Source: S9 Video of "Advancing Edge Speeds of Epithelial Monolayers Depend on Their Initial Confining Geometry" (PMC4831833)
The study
The authors grow epithelial monolayers (MDCK, a control epithelial line, and MCF7, a breast cancer line) to confluence inside circle, square or cross-shaped PDMS stencils on collagen I-coated plastic dishes, peel off the stencil, and film the cells to test how the confining shape and the actin-myosin cytoskeleton affect collective migration.

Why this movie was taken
It is part of the inhibitor experiments. MDCK cells confined in a cross were treated with 50 µM blebbistatin, which inhibits myosin 2. One arm of the cross is shown after release; the paper calls the outer tips of the arms vertices. Single panel, phase contrast, 10X objective, no fluorescent marker. The printed clock runs from 00:00 to 16:00 hrs. Images were acquired every 10 min; the interval between the frames of this movie is not stated. Scale bar 200 µm. The cyan text is a title and copyright label.

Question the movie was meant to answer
How do the edges and the cells of an MDCK monolayer arm behave after release from confinement when myosin 2 is inhibited, and does this differ along the arm?

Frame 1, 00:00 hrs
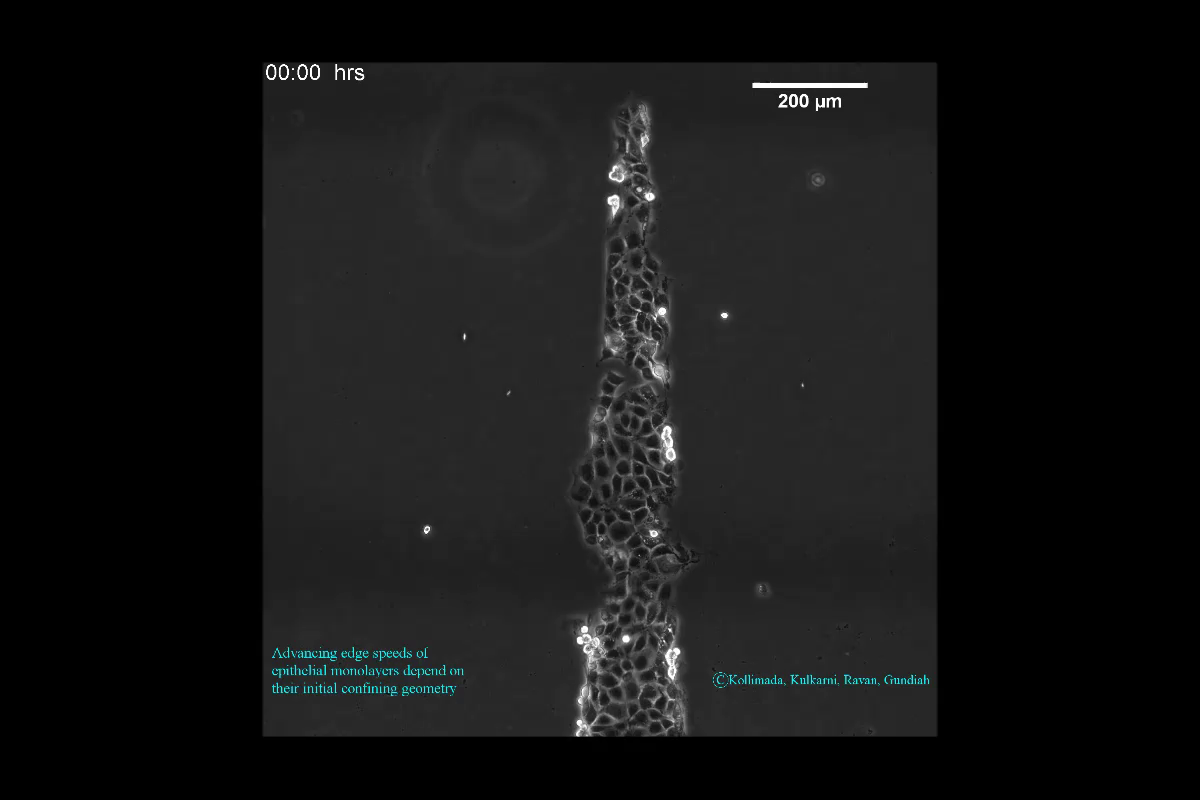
An MDCK sheet is a cohesive epithelium: cadherin junctions tie each cell's actin cortex to its neighbours', and integrins grip the collagen I beneath. When free space opens, edge cells normally push out lamellipodia by Arp2/3-driven actin assembly. Myosin 2 pulls on adhesions, retracts cell rears, tensions the junctions and contracts the actin cables that often line a free margin, so pulling forces pass back through the sheet. Blebbistatin blocks myosin 2 motor activity but leaves actin polymerisation intact, so the experiment asks how far the edges can advance without contractility, and whether the vertex behaves differently from the long flanks.

At release, the arm is still a compact strip of closely packed polygonal cells, two or three abreast near the vertex (about 60 µm) and roughly 180 µm wide toward the cross's centre. Much of the margin keeps the stencil's straight outline, with few broad lamellipodia, so spreading has barely begun. The strip is not perfect: a cleft nearly cuts across it midway, one flank is notched, and a ragged flap juts from the other, probably damage from peeling. Rounded, phase-bright cells cluster along the edges; these are probably loosened or injured, though some could be mitotic.

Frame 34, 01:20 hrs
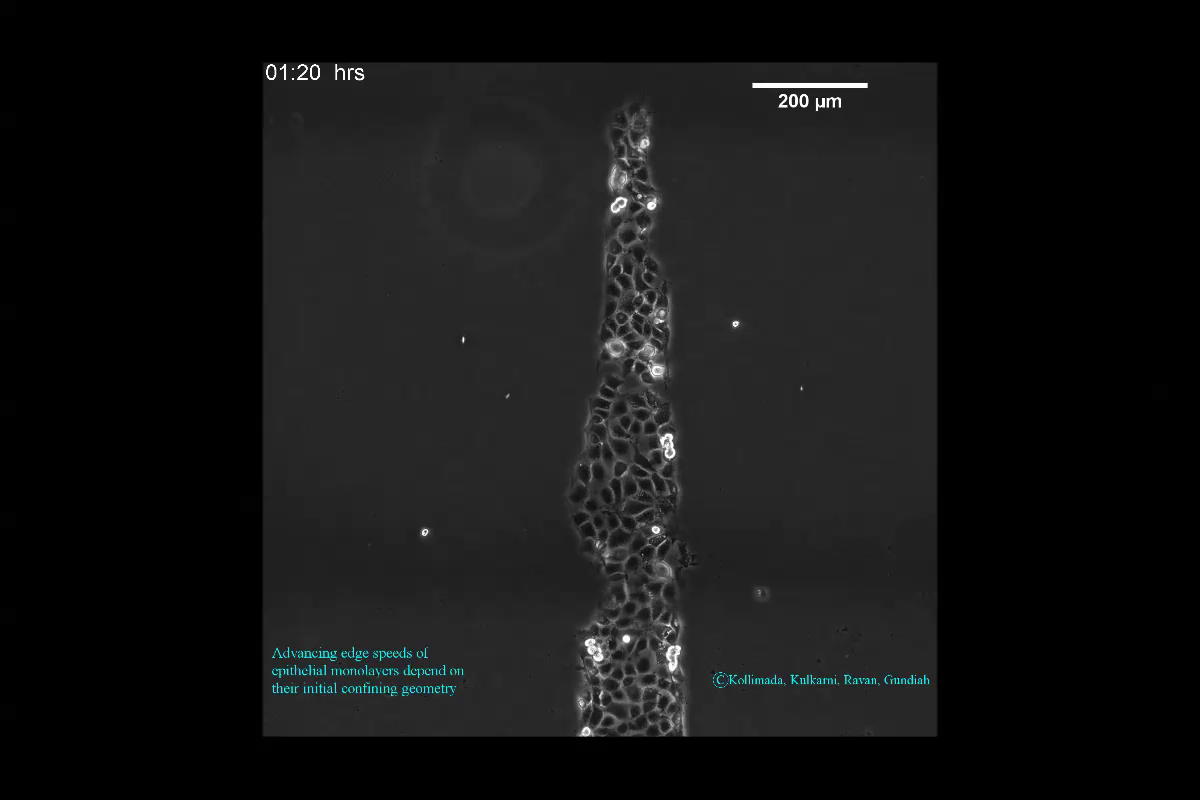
The sheet mostly re-spreads within its own outline before it expands outward. Over 80 minutes, cells on both sides of the midway cleft spread toward each other, so the long bare slit shrinks to a pocket about 20 µm across plus an open mouth on one flank. The inset above the ragged flap fills by about 15 µm, but the lower notch by only about 5 µm. Meanwhile the vertex widens by about 10 µm without moving forward, and the long flanks stay close to the stencil outline. In MDCK wounds, Rac-dependent crawling can close gaps without a contractile actin ring (PMC3053312); that is probably how the cleft narrows here with myosin 2 inhibited, although the protrusions are too thin to resolve.

Several rounded cells near the vertex have dimmed and broadened, suggesting that they are re-adhering to the collagen or to the sheet; this favours loosened but living cells over dead ones. At the ragged flap, a broad flat cell has become compact and rounded at the margin, leaving a dark remnant outside, so the outermost part was probably debris or torn material rather than advancing epithelium.

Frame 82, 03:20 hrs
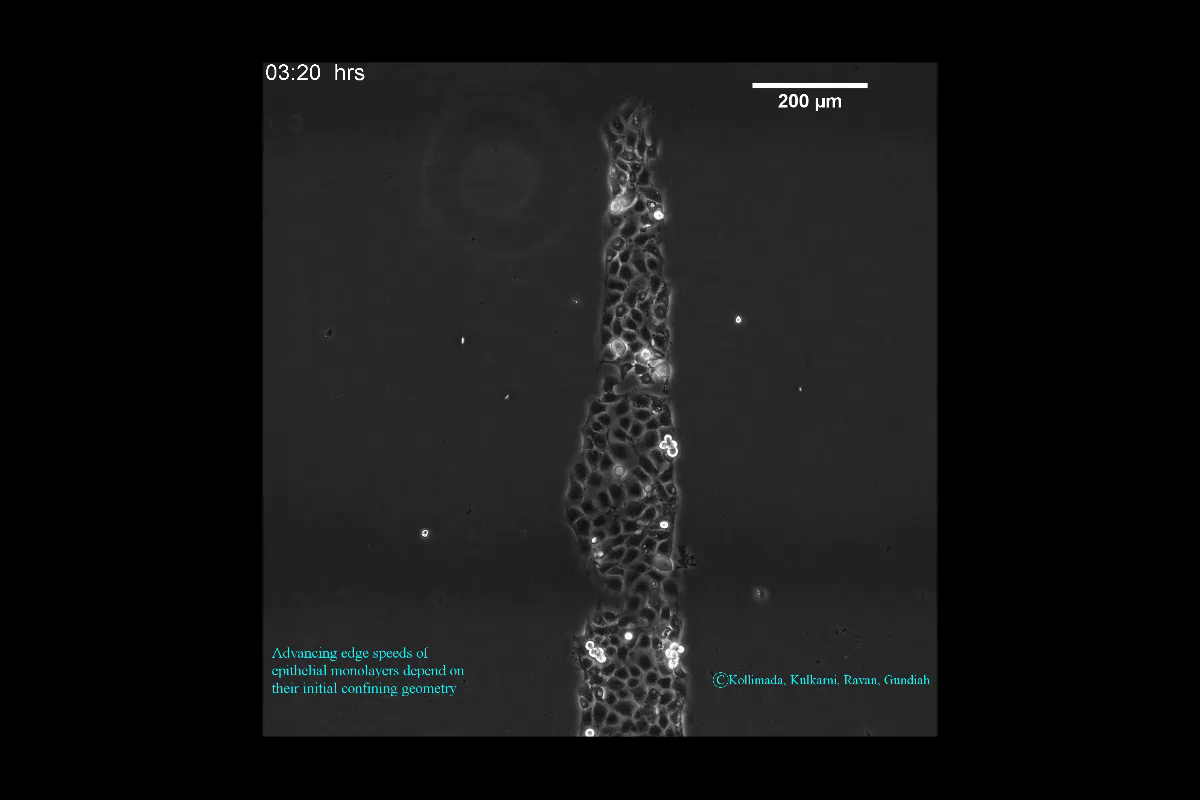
The vertex is now spreading sideways, faster than most of the flanks. Its tip widens by only about 5 µm over two hours, but the rows just behind it fan out more, taking that part of the arm from roughly 80 to 110 µm as a flank cell re-spreads outward. The foremost margin looks thin and frayed and does not advance measurably. This fits actin-driven protrusion continuing with little myosin 2 activity to retract or smooth the edge. Vertex cells also have free space on three sides, which probably favours fanning.

Along the long flanks, cells just behind the vertex fill the inset on one side by about 15 µm. The lower notch is already unstable: the upper part of its lining creeps outward by about 15 µm, while the lower part draws back by a similar distance after 02:40. The midway cleft has not closed further. The smooth, pale areas across it could be thin lamellae or uncovered collagen.

A bright two-lobed pair near the vertex and a rounded cell beside the cleft flatten, consistent with re-spreading; the pair might be a dividing cell. The bright flank clusters do not spread, so they may be dead or unable to attach.

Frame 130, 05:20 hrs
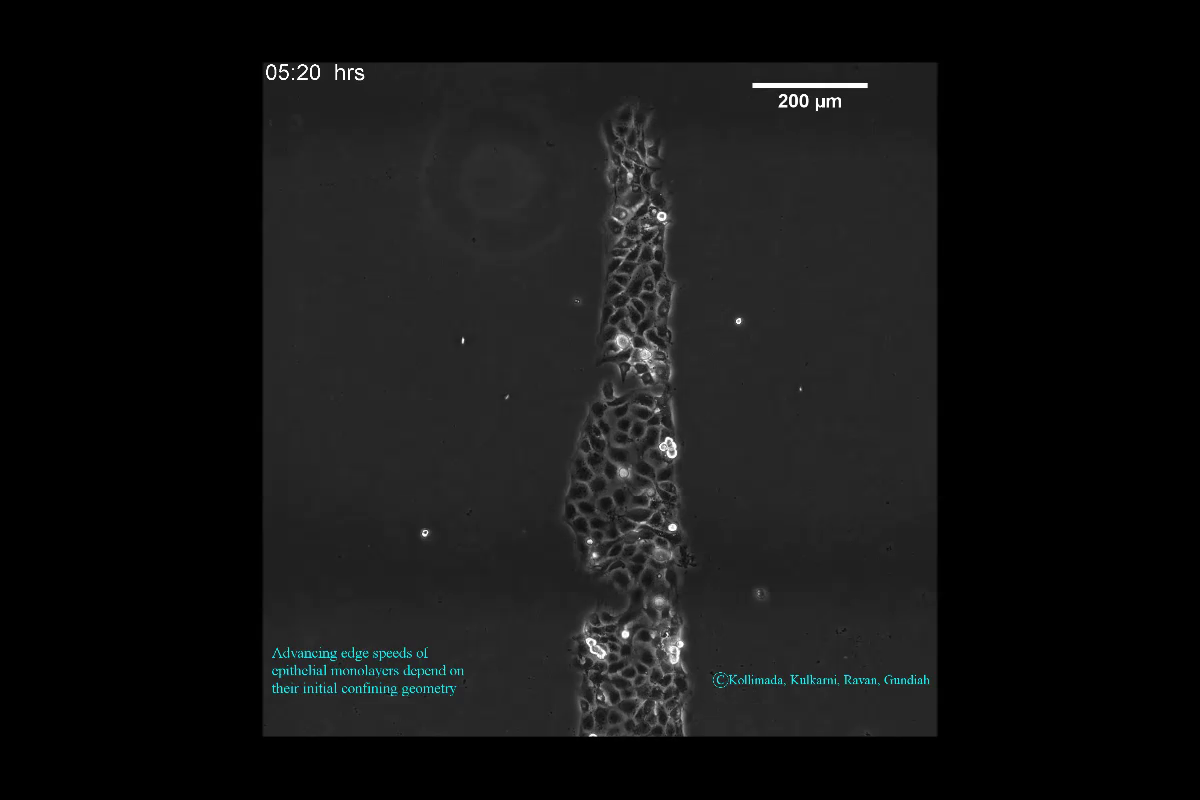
Repair is now going backwards: both breaks in the sheet reopen. The midway cleft loses the pale cell and lamella-like bridge on one flank, leaving an open, concave bay with a tapered cell hanging at its rim. The lower notch also deepens by roughly 30 µm as the cells lining it draw back, so the earlier infilling was not stable. Thin lamellae probably covered part of these gaps without anchoring firmly. Myosin 2 tension normally helps reinforce cadherin junctions and focal adhesions, so cells crawling apart could separate more easily without it; retraction from residual tension or injury is also possible.

The vertex holds its widened, frayed shape but gains almost no ground, so its head start over the flanks has stalled. Between the vertex and cleft, several cells elongate, mostly obliquely, suggesting that they rearrange within the strip while its outline barely moves. The former two-lobed pair keeps flattening. A pale, rounded cell has appeared beside the lower notch, and could be entering mitosis or detaching.

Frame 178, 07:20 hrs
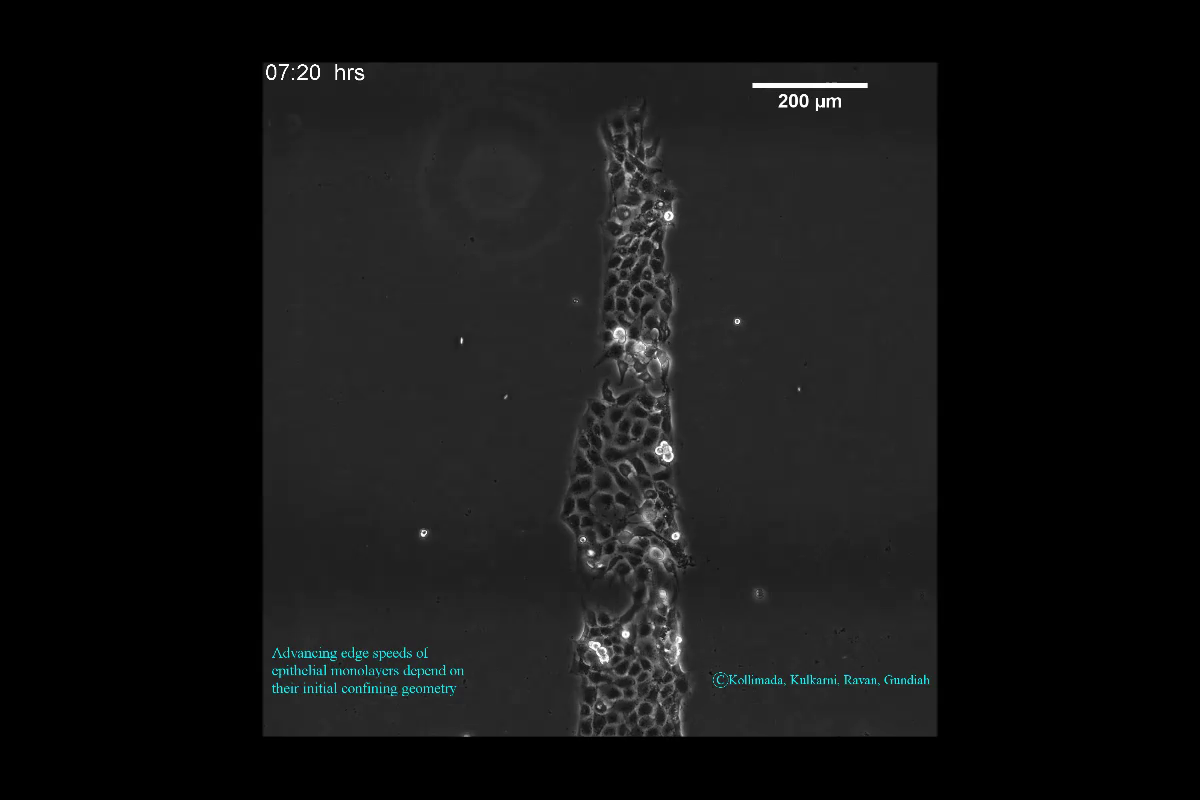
Gap-edge cells keep losing ground, and the sheet begins to part in a third place. The lower notch opens upward by roughly 20-30 µm as its upper rim draws back, leaving a thin, stretched column of cells as the link along the opposite flank. At the midway cleft, rim cells taper into spikes instead of broad lamellae. Mid-sheet, from 06:40, neighbouring cells draw apart around a smooth, pale area about 35-40 µm across, either bare collagen or a very thin lamella. With myosin 2 inhibited, rears and long processes probably release poorly. Weakened junctions may also let neighbours drift apart: in MDCK islands, the same dose raised the share of ruptured cell contacts from about 10% to 40% (PMC13370384).

The strip between vertex and cleft behaves differently: many of its elongated cells return to a compact cobblestone, so that stretching was reversible. The vertex grows narrow spikes but barely advances; a small flank protrusion just behind it moves outward.

The pale cell beside the lower notch shrinks into an irregular bright body without visible daughters, favouring injury or detachment. The cleft cell rounds and brightens again, so its re-spreading did not last. Mid-sheet, another rounded cell becomes oval without visibly dividing; failed cytokinesis is possible, but its mitotic state is unproven.

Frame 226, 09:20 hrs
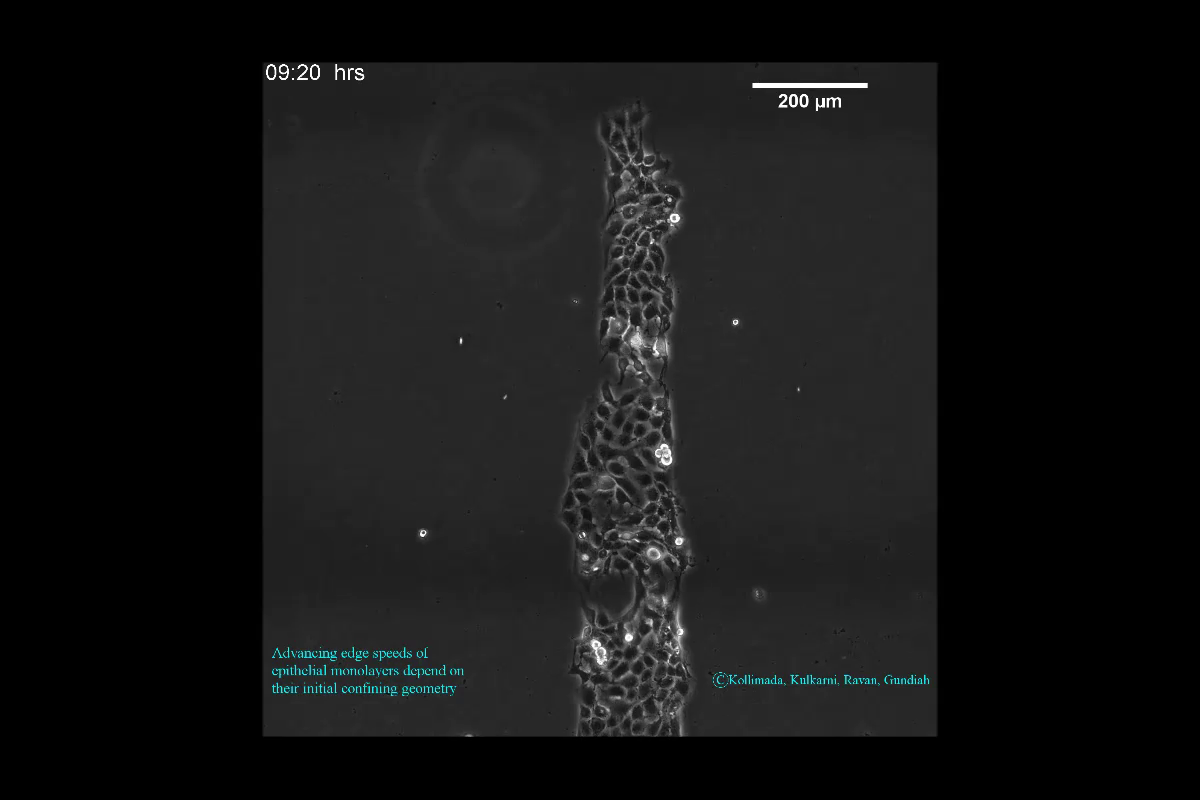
The sheet keeps remodelling its breaks without sealing them. At the lower notch, a thin cell strand now appears to bridge the outer flank, turning the notch into a rounded hole, while the column on its inner side broadens as cells spread into it. The hole's smooth, concave inner margin suggests that the cells there are under some tension, perhaps passive stretch between anchored ends or residual myosin 2 activity, but they are not crawling inward appreciably. At the cleft, spikes shorten and the open bay enlarges by about a third. The pale mid-sheet area grows until 08:40, then begins to narrow by 09:20.

The pale cell beside the hole dims and spreads again, so my reading of injury or detachment was probably wrong. The rounded cleft cell flattens too, by about 08:40. Such repeated rounding and re-spreading fits unstable adhesion, with no clear division. The bright cluster on the flank near the hole mostly disappears, by detachment or re-spreading.

The vertex stays stalled, while the flank protrusion behind it gains about 15 µm: advance is now local rather than led by the vertex.

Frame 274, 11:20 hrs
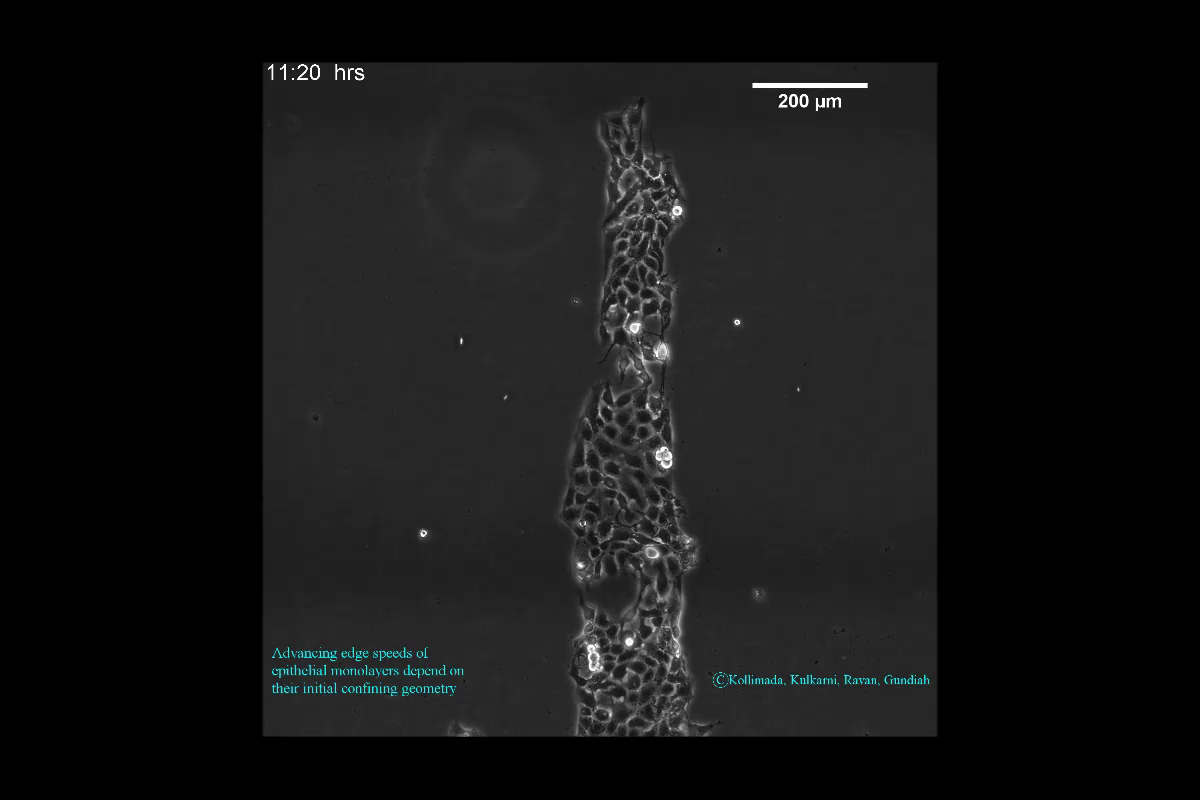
The sheet's breaks stop growing and are increasingly spanned by stretched cells. At the midway cleft the open bay, which had been widening, holds its size until 10:40 and is slightly smaller by 11:20, as a column of lower-rim cells climbs its outer flank. Upper-rim cells keep long, thin tails, and toward the opposite flank a few stretched cells and a thin strand frame smooth pale patches that may be new gaps or very thin lamellae. Poor tail retraction under myosin 2 inhibition probably explains these shapes. Mid-sheet, tapered cells extend across the earlier pale area and largely cover it. Beside the hole, elongated cells fill the inner column, so local repair is possible without sealing the hole.

At the cleft, a cell on the opposite flank brightens and rounds by 10:40 without visible division, while a neighbour that was already bright compacts. The pale mid-sheet cell instead flattens into its neighbours, favouring re-spreading over mitosis.

Above the hole, a rounded flank cell spreads after 10:40 over the old dark remnant, and the margin there bulges outward by about 10 µm over the interval. Near the cross's centre, another flank puts out a longer spike. The vertex gains only a corner spike of about 10 µm, and the flank protrusion behind it stalls, so advance stays scattered and short-lived.

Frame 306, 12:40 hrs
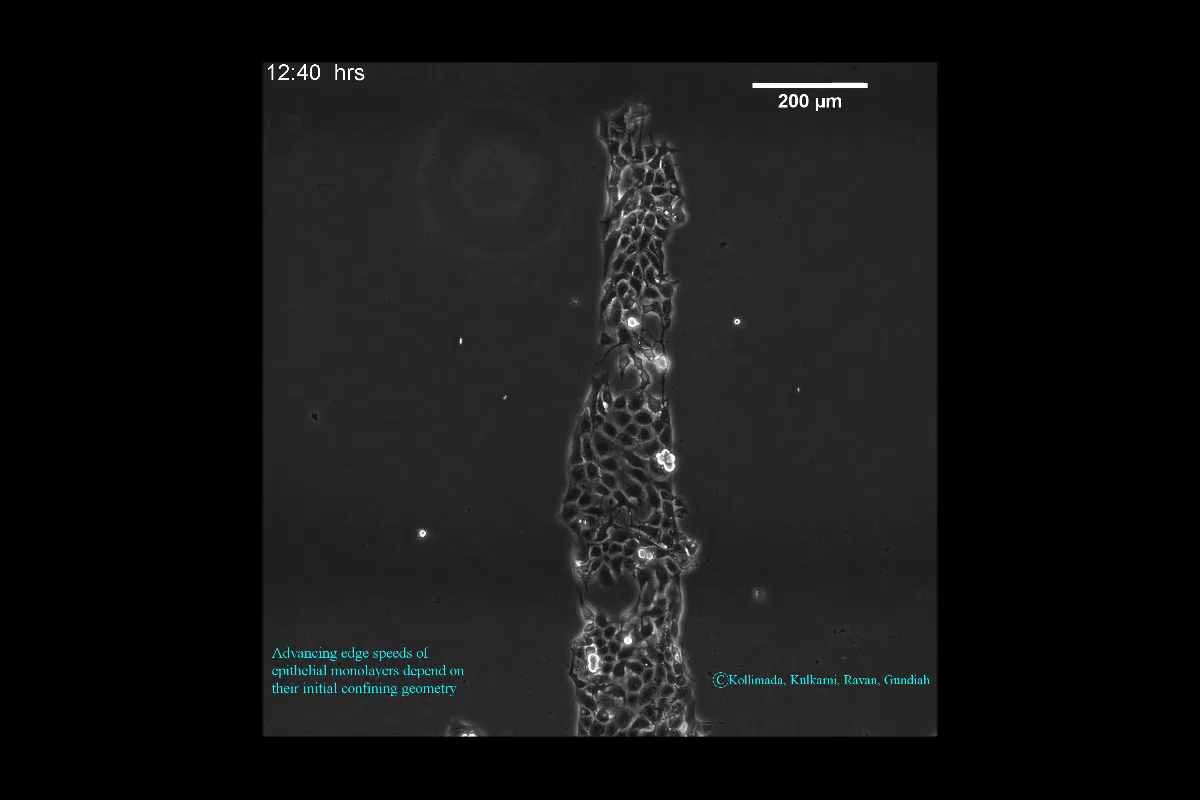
The cleft is remodelling into a web of stretched cells, and its open mouth is narrowing faster. The corner cell of the lower rim extends toward the upper rim's long spike, reducing that gap from about 35 to 20 µm, mostly by 12:00. On the opposite flank, a rounded cell shifts toward the lower rim, while thin branched tails persist behind it. Crawling can therefore still bring the sides closer, though they have not met; poor tail retraction probably leaves the tails.

Just above the hole, the rounded cell becomes two adjacent round bodies by 12:00, still paired at 12:40. This looks like division, so inhibition of myosin 2 may be incomplete, but furrow regression or blebbing cannot be excluded. The hole itself shrinks only slightly.

Near the vertex, a bright flank cell flattens after 12:00, making a small bulge. The main outward move is at the shoulder between this flank and the vertex, where spiky cells spread sideways by about 30 µm. At the vertex itself the corner spike gives way to a broader, thin lamella, with no net forward gain. The spike near the cross's centre shortens, so advance remains patchy.

